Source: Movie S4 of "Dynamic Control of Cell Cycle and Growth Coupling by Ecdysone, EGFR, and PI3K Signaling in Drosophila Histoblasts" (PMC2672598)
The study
Histoblasts are the precursor cells of the adult abdominal epidermis. They lie in small nests among larval epidermal cells (LECs), which grow and endoreduplicate. The authors combine genetic clones with live confocal imaging of pupae to ask how signalling pathways affect histoblast division and growth.

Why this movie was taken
To follow a cell lacking son of sevenless (sos), a Ras-GEF acting downstream of the EGF receptor, beside wild-type cells. A single sos mutant cell was made by mitotic recombination at the blastoderm stage (MARCM) and is marked with GFP (green). Nuclei of histoblasts and LECs carry His2-YFP (shown red; bright nuclei look orange to yellow). Single panel, anterior dorsal nest. The caption gives 1–8 h after puparium formation (a related figure says 0–8 h). The printed clock runs from 0 to 350 min; 71 frames suggest about 5 min per frame. The exact age at 0 min is not stated. No scale bar is visible.

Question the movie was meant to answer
How does the sos mutant cell behave over this period, compared with its wild-type neighbours?

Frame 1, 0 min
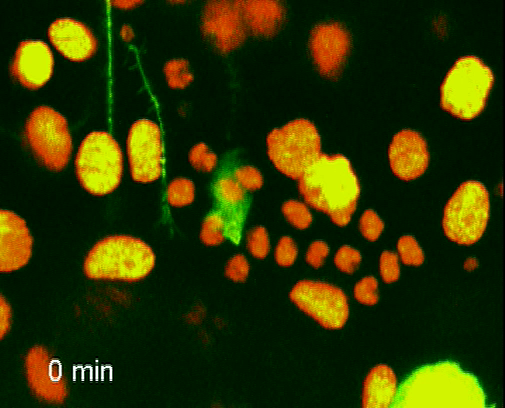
The anterior dorsal histoblast nest is a small island of diploid precursors set among larval epidermal cells (LECs), which grew by endoreduplication. His2-YFP shows the difference: about 15 small histoblast nuclei lie among much larger, presumably polyploid LEC nuclei. From other work, nests hold 5 to 17 cells that grow about 60-fold through larval life without dividing [PMC11175506], arrested in G2 until an ecdysone pulse at pupariation releases them into fast divisions [PMC4538364]. Their progeny eventually replace the LECs.

Sos loads Ras with GTP downstream of the EGF receptor, a route to MAPK activity that can support growth, division or survival. A single sos mutant histoblast inside a wild-type nest tests whether a cell needs this pathway itself, because its neighbours share the same hormone and tissue environment. Protein inherited from before recombination should be largely diluted or degraded by now, though the frame cannot show this.

GFP fills the cytoplasm of the mutant cell, which is elongated around one small nucleus, similar in size to its neighbours' nuclei, so it has persisted in the nest. No histoblast shows a clear metaphase or anaphase figure, but several nuclei, including some close to the clone, are lobed or indented rather than round, and may already be preparing to divide. The smooth, thin GFP-positive processes, one ending in fine branches beside the nest, are probably dendrites of a labelled sensory neuron, and the very bright large cell is probably a labelled LEC.

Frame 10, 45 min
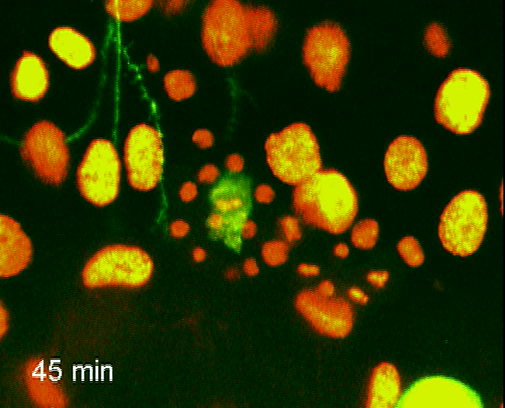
The nest has been released from G2: histoblasts are entering mitosis nearly together, and the *sos* mutant cell is going with them. Condensed His2-YFP plates appear first around the mutant cell by 10 to 20 min, and those neighbours have paired, compact daughter nuclei by about 30 min. Cells farther along the nest follow and hold plates at 45 min, while a few are still in interphase. The order is not strict: one cell touching the clone forms its plate only at 30 to 35 min, and others near it are still undivided at 45 min.

The mutant nucleus stays in interphase a little longer than its closest neighbours', then condenses into a plate at 40 to 45 min as its cytoplasm becomes more compact. That lag lies within the spread among wild-type cells. Entry into this first mitosis thus seems not to need Sos in the cell itself, barring residual protein. Ecdysone-induced String/Cdc25, which activates Cdk1 [PMC4538364], is the likely trigger. The LECs, being endocycling cells, show no mitosis.

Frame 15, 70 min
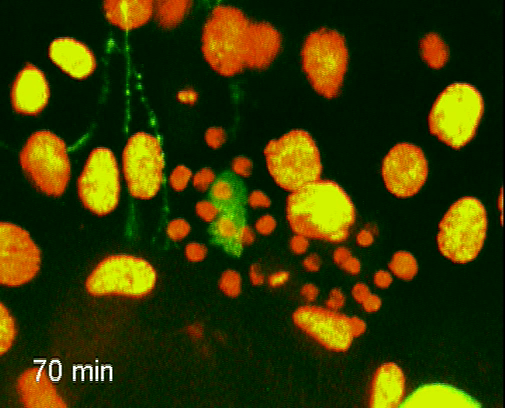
The *sos* mutant cell completes its first pupal mitosis on a normal-looking schedule. Its metaphase plate at 45 min separates, and by 55 min two nuclei lie at opposite ends of the GFP-filled cytoplasm. A waist forms between them, consistent with cytokinesis, and by 70 min both daughter nuclei are round and decondensed, like those of wild-type daughters. Chromosome segregation and mitotic exit therefore do not seem to need Sos in the cell itself, again barring residual protein.

The combined GFP-positive area stays within about 10% of its starting value, so this looks like a partitioning of stored cytoplasm without much growth, as expected from histoblasts' larval growth.

Wild-type histoblasts along the nest have mostly finished too, leaving pairs of small nuclei. Stragglers remain: one still holds a plate at 70 min, a large undivided nucleus beside it has come back into focus, and a separate cell outside the nest, probably a late histoblast, has just condensed or separated its chromosomes. The LECs remain undivided.

The GFP-labelled neuronal processes beside the nest turn from smooth to beaded between about 45 and 70 min. This is probably the start of dendrite pruning, another ecdysone response of this stage: in other work, sensory dendrites become thin, blebbed and fragile by about 5 h after pupariation [PMC9856751].

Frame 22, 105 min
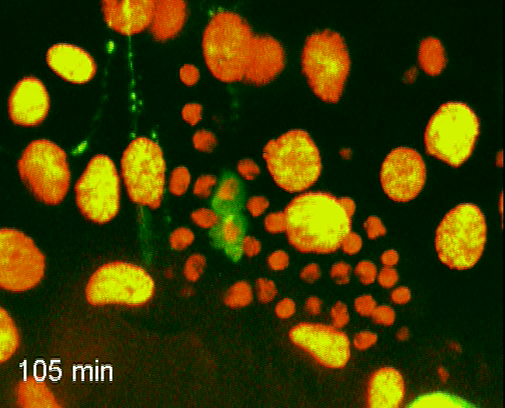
Most stragglers complete the first division wave, while the *sos* mutant daughters sit in interphase alongside wild-type daughters. The plate still present at 70 min separates by 80 min. A larger nucleus at the far edge of the nest condenses from about 80 min, forms a plate by 90 min and splits at 95 min, so wild-type entry into mitosis spans more than an hour. The outlying cell I called a probable late histoblast also separates at about 85 min and leaves two small, round nuclei, which fits that identity. The wave is not complete: a large nucleus near the clone, which I can follow from 0 min apart from a spell out of focus, still has not divided.

Both mutant daughters keep rounded nuclei of wild-type size, and the waist between them is sharper, as if they were now separate cells. Neither enlarges obviously, dies or leaves the nest. Wild-type daughters born earlier have not re-entered mitosis either, so the mutant pair's pause is not a defect. Both are probably replicating DNA: in other work, early histoblast cycles run on Cyclin E accumulated beforehand [PMC11175506], though His2-YFP cannot show S phase. The next mitosis will test whether Sos loss slows the cycle.

The neuronal processes keep breaking down: the one that ended beside the nest is now mostly separate beads.

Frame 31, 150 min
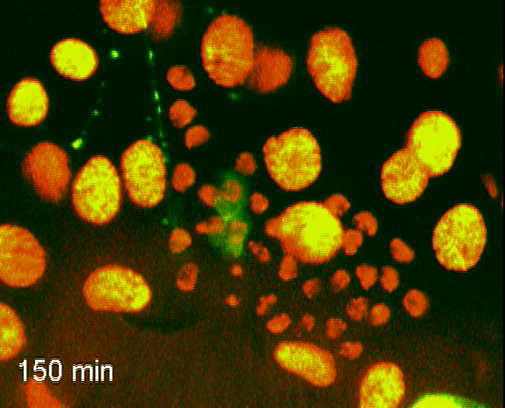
The nest stays mostly in interphase, but one wild-type histoblast near the clone makes a very late first mitosis: the large nucleus left undivided at 105 min condenses into a plate by 130 min, holds it through 145 min, and has split into two compact chromatin masses by 150 min. It is about two hours behind the first cells in the nest, so release from G2 is not tied tightly to position, and wild-type cells alone span a wider range than any lag seen in the mutant. An adjacent nucleus becomes bar-like, then lobed, and a few others next to the clone look coarse or elongated, perhaps preparing for the second mitosis.

Both *sos* mutant daughters keep round, decondensed nuclei and do not divide, enlarge clearly or die. Most wild-type histoblasts are also waiting, so this is not yet a delay; the mutant pair were born later than their earliest neighbours. Their GFP has dimmed steadily while its area is unchanged, so bleaching is the likely cause and it does not show cytoplasmic loss.

Pruning of the labelled neuron advances: one process has broken into separate puncta ending in a bright swelling, and the one beside the nest has almost gone. Among the LECs, one nucleus has drifted roughly a nuclear diameter since the start, until it touches a neighbour.

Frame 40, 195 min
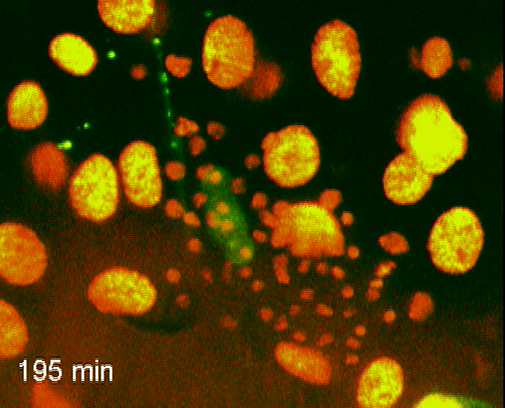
The nest is sweeping through its second mitotic wave, and the *sos* mutant pair divides with it. Wild-type histoblasts around the clone condense and separate chromosomes at about 165 to 175 min. Cells farther along the nest show plates at 180 min and mostly paired, compact nuclei by 190 min, repeating the order of the first wave.

Both mutant nuclei stay in interphase until about 170 min, are condensing by 180 min, and sit as compact chromatin in rounded cells at 190 min. By 195 min four small nuclei lie within the GFP-filled cytoplasm. Mutant divisions are therefore about 140 min apart, much like the nearest wild-type cells, whose earlier start is simply preserved. Sos loss causes no obvious slowing here.

The clone's GFP-positive area grows little while nuclei become smaller in mutant and wild-type cells alike, consistent with cleavage-like divisions spending larval stores. That probably explains why Ras-driven growth is dispensable so far. A few wild-type nuclei at the nest edge have still not divided.

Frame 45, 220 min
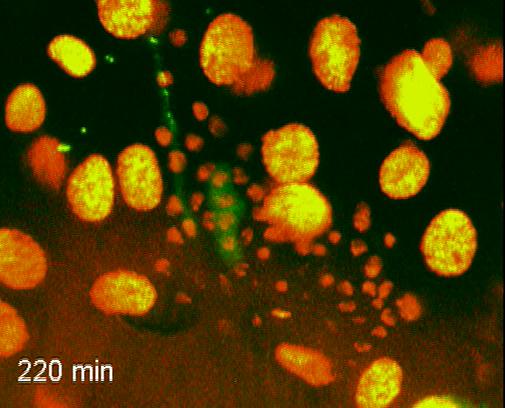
The four *sos* mutant granddaughters have completed exit from their second mitosis and settled into interphase. Their chromatin, compact and tightly paired at 195 min, has expanded into round nuclei spaced more evenly along the GFP-filled cytoplasm and similar in size to wild-type neighbours. None condenses again or dies, so loss of Sos has not blocked nuclear re-formation or early survival.

Wild-type stragglers continue the wave. Beside the clone, next to the neuronal process, a coarse, condensing nucleus resolves into two daughters by about 205 min. A more outlying cell forms a plate at 205 min and leaves two well-separated nuclei by 215 to 220 min. On the clone's other side, a large nucleus that was coarse at 200 to 205 min forms a plate at 210 min and has left mitosis by 220 min. Farther along, another condenses at about 215 min and holds a plate at 220 min. The mutant cells therefore divided ahead of several wild-type cells, which further weakens any case for a slowed cycle.

Nest nuclei are dimmer there, probably out of focus, so their apparent scarcity does not show cell loss. A large LEC nucleus overlying part of the nest has begun to slide toward its LEC neighbour while other LEC nuclei hold their places.

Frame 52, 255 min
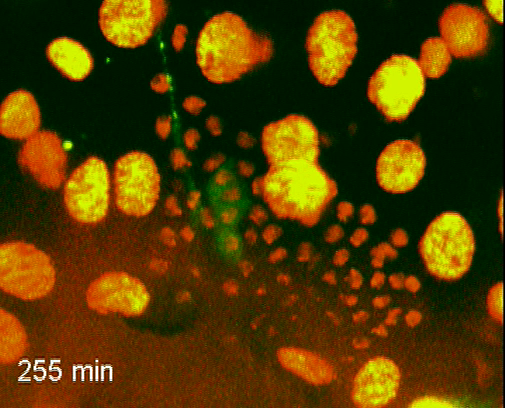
The nest is finishing its second wave of divisions and settling into interphase, with the *sos* mutant granddaughters in step. The wild-type plate held at 220 min has separated by 225 min, and the larger nucleus at the far edge condenses into a bar by about 230 min and appears as two nuclei by 240 min. Most small nuclei then round up and spread more evenly, and many that were dim are now clear, supporting defocus rather than cell loss.

All four mutant nuclei stay decondensed, comparable in size to wild-type neighbours. GFP now bulges around individual nuclei, notably the end cell, consistent with separate cells. None dies or visibly leaves the nest, so stored cytoplasm probably still suffices without Sos. The mutant cells are only about 65 min past mitosis, against a roughly 140 min cycle, so their pause is expected; the third division is the next test.

The LECs show no mitosis, but the nucleus overlying the nest has slid by more than half its diameter since 200 min and now overlaps its neighbour, while other LEC nuclei barely move. That points to movement of this nucleus or its cell rather than of the whole epidermis. One labelled neuronal process is reduced to one or two puncta. Another remains beaded and runs into a faint GFP streak beside the clone; nuclei in that streak should not be counted as mutant.

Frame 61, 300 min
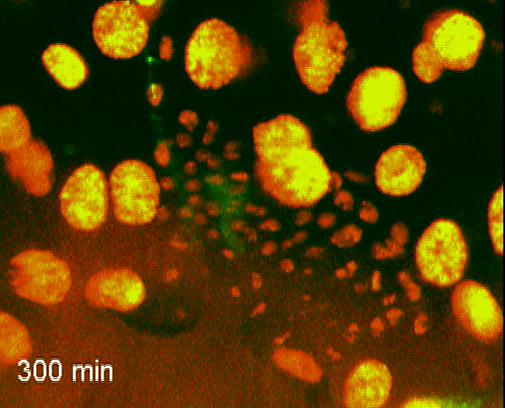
The third mitotic wave has begun, again starting around the clone, and the *sos* mutant cells appear to be joining it. Wild-type histoblasts beside the clone go from rounded nuclei at 270 min to compact, bar-like chromatin at 275 to 285 min. By 290 to 300 min, smaller and more numerous nuclei crowd that region. Farther along the nest, most nuclei are still rounded at 290 min, but several are coarse or rod-like at 300 min, so the wave is probably spreading as before.

The four mutant nuclei are rounded until about 270 min. One is bar-like at 280 min and the end cell holds a plate at 285 min; by 300 min small nuclei are packed more densely within the upper part of the GFP-positive area. I cannot assign each one: the dividing nuclei turn dim at 290 to 295 min, GFP is faint, and a separate faint streak continuing from the pruning neuronal process runs among wild-type cells beside the clone. Completed division of all four is therefore only probable.

The second-to-third interval is nearer 100 min than the 140 min I expected, but wild-type neighbours shortened theirs similarly, from roughly 155 to 110 min. Sos loss therefore still causes no clear delay.

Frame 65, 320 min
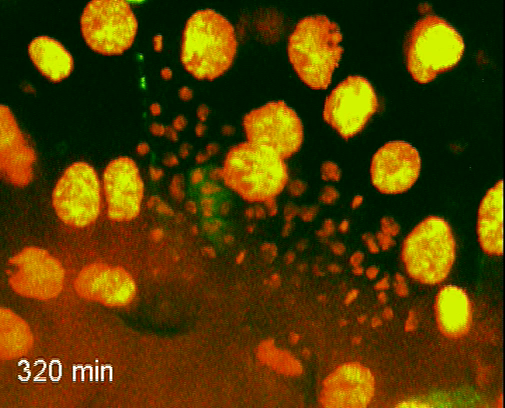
The third division wave has passed through the region around the clone, and most of the *sos* mutant cells have probably come out of it with their neighbours. By 320 min roughly five to seven small, mostly rounded nuclei lie within the GFP-positive patch, where there were four before this wave. That supports a third division in at least some mutant cells, although overlapping nuclei and blurred boundaries prevent an exact lineage count, and one mutant cell could still be late. None of the nuclei is obviously fragmenting.

Wild-type histoblasts farther along the nest divide later. Two relatively large nuclei condense from about 305 min and are small, bright plate-like masses by 320 min. Several mutant cells therefore finish before these wild-type cells, again giving no sign of a slowed cycle without Sos. Histoblast nuclei now have about two thirds of the projected area they had before this wave, as expected if the divisions remain reductive.

The LECs still do not divide, but one nucleus of an overlapping pair slides toward the clone by about half its diameter. Most other nuclei shift a little in the same direction, so tissue movement adds to this; it may also hide some histoblasts.

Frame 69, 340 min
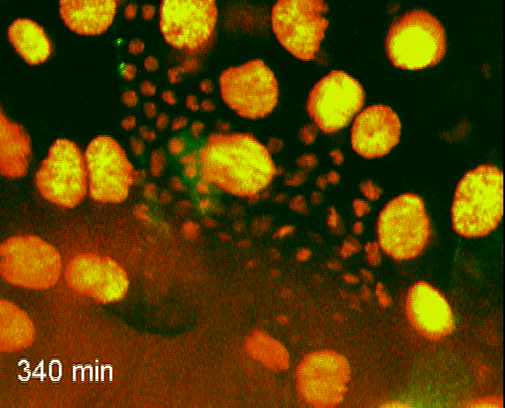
The third wave is ending in the nest's later-dividing region, while the *sos* mutant clone stays mostly with wild-type cells already back in interphase. The two plate-like chromatin masses seen at 320 min are small, round nuclei by 330 min, so those wild-type cells have probably left mitosis. A few others at the nest margin show compact bars at 330 to 340 min. Around the clone, histoblast nuclei are round and fairly evenly spaced.

Several small, mostly rounded nuclei remain within the mutant patch, with no obvious fragmentation. One looks bar-like at 330 min and may be a late division, but I cannot follow it, because a large LEC nucleus increasingly covers the clone.

Much of the field, LECs and histoblasts together, now shifts the same way, many LEC nuclei moving by up to half a nuclear diameter or more in 20 min, while some barely move. The epidermis is therefore being displaced and deformed as a sheet, probably by pupal body movement: in other work, morphogenetic tissue movements increase after about 4 to 5 h [PMC8967408, PMC9856751]. Movement also smears nuclei during scanning at 335 to 340 min, so their stretched shapes are not evidence of mitosis.

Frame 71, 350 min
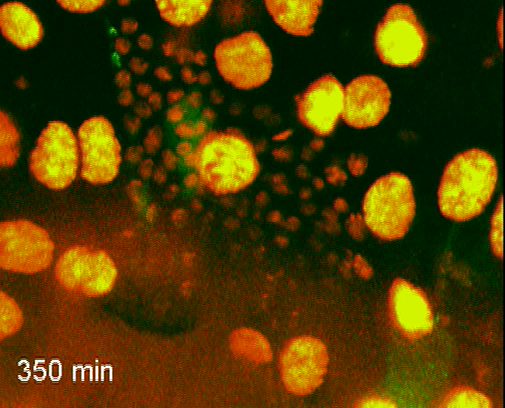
The nest ends the movie mostly in interphase, with the *sos* mutant descendants still alive among wild-type cells after a probable third division. By 350 min a few small, rounded nuclei of wild-type size are visible within the GFP patch. None looks condensed or fragmented, though the overlying LEC nucleus still prevents a full count toward the expected eight. That nucleus, stretched at 340 min, is now round, supporting movement as the cause of its distortion. A second, fainter GFP patch lies apart from the clone, where the streak beside it ran earlier; it may be neuronal debris or a labelled cell, so I do not count it as part of the lineage. Only a short beaded remnant of the labelled neuronal processes is left.

In the later-dividing region, one wild-type nucleus is bar-like while its neighbours are round. It is probably a late mitosis rather than scanning smear, but could be a plate or an interphase nucleus seen edge-on.

Across roughly six hours, Sos loss therefore causes no evident delay in the first two divisions and probably none in the third. Stored growth and ecdysone-driven Cdc25 could explain this, although residual Sos remains possible. The movie does not test whether Ras signalling is needed later, when histoblasts must grow between divisions.

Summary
The anterior dorsal nest increases its cell number by rapid, reductive divisions, while the surrounding LECs, which grew by endoreduplication, never visibly divide. At 0 min about 15 histoblasts are undivided, one of them the GFP-marked *sos* mutant. From other work, they are held in G2 with growth stored during larval life [PMC11175506] until ecdysone induces String/Cdc25 [PMC4538364]. The first mitotic wave starts around the clone at 10 to 20 min and runs along the nest until about 95 min, with one wild-type cell near the clone dividing for the first time only at 130 to 150 min. The mutant cell forms a plate at 40 to 45 min and has two daughter nuclei by 55 min. A second wave follows at about 160 to 240 min, with the mutant pair dividing at about 180 to 195 min to give four. A third starts at about 275 to 280 min; the mutant cells probably divide from about 280 min, leaving a few visible interphase nuclei in the GFP patch at 350 min. Nuclear area falls by about half across the second wave and by a third across the third, while the clone's area stays nearly constant, as expected if stored cytoplasm is being partitioned. Meanwhile the labelled neuronal processes beside the nest bead, fragment and largely disappear.

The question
The *sos* mutant cell behaves much like its wild-type neighbours: it divides at a similar pace, its daughters re-form round nuclei of similar size, and none visibly dies or leaves the nest. The movie answers this clearly for two divisions and partly for the third. One mutant nucleus at 0 min, two at 105 min and four at 220 min are the best evidence. At 320 min I count only about five to seven in the patch, and at 350 min an overlying LEC nucleus prevents a count of eight. This is one clone, cell size was not measured, and residual Sos cannot be excluded. Sos therefore appears dispensable in the cell itself for these early divisions; later growth is untested.

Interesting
First, divisions begin near the clone and spread along the nest in all three waves, with exceptions such as the late cell at 130 to 150 min. Cells could inherit their initial timing, or a graded signal could reset it each cycle. Tracking lineages with a FUCCI reporter, then delaying one cell with brief String knockdown, would separate these.

Second, the mutant's interval falls from about 145 min to nearer 100 min, and neighbours shorten theirs from roughly 155 to 110 min. Another study measured about 2.7 h before 3 h after pupariation and then slowing [PMC8967408], so this speeding-up may be local or particular to this pupa. S phase may shorten, or G2 may shrink as Cdc25 builds up. I am moderately sure, because third-division lineages are blurred. PCNA-GFP imaging in unmarked nests would time each phase.

Third, the GFP-positive processes turn from smooth to beaded by about 70 min, break into puncta by 150 min and are almost gone by 350 min. This is probably larval dendrite pruning, driven by the same hormone that starts the divisions; in other work, tissue movement helps tear the weakened dendrites [PMC9856751]. I am fairly sure of the breakdown, less sure of the cell type, because no cell body is identified. A neuron-specific marker would settle it. A faint GFP streak where one process meets the nest could be mistaken for part of the clone.

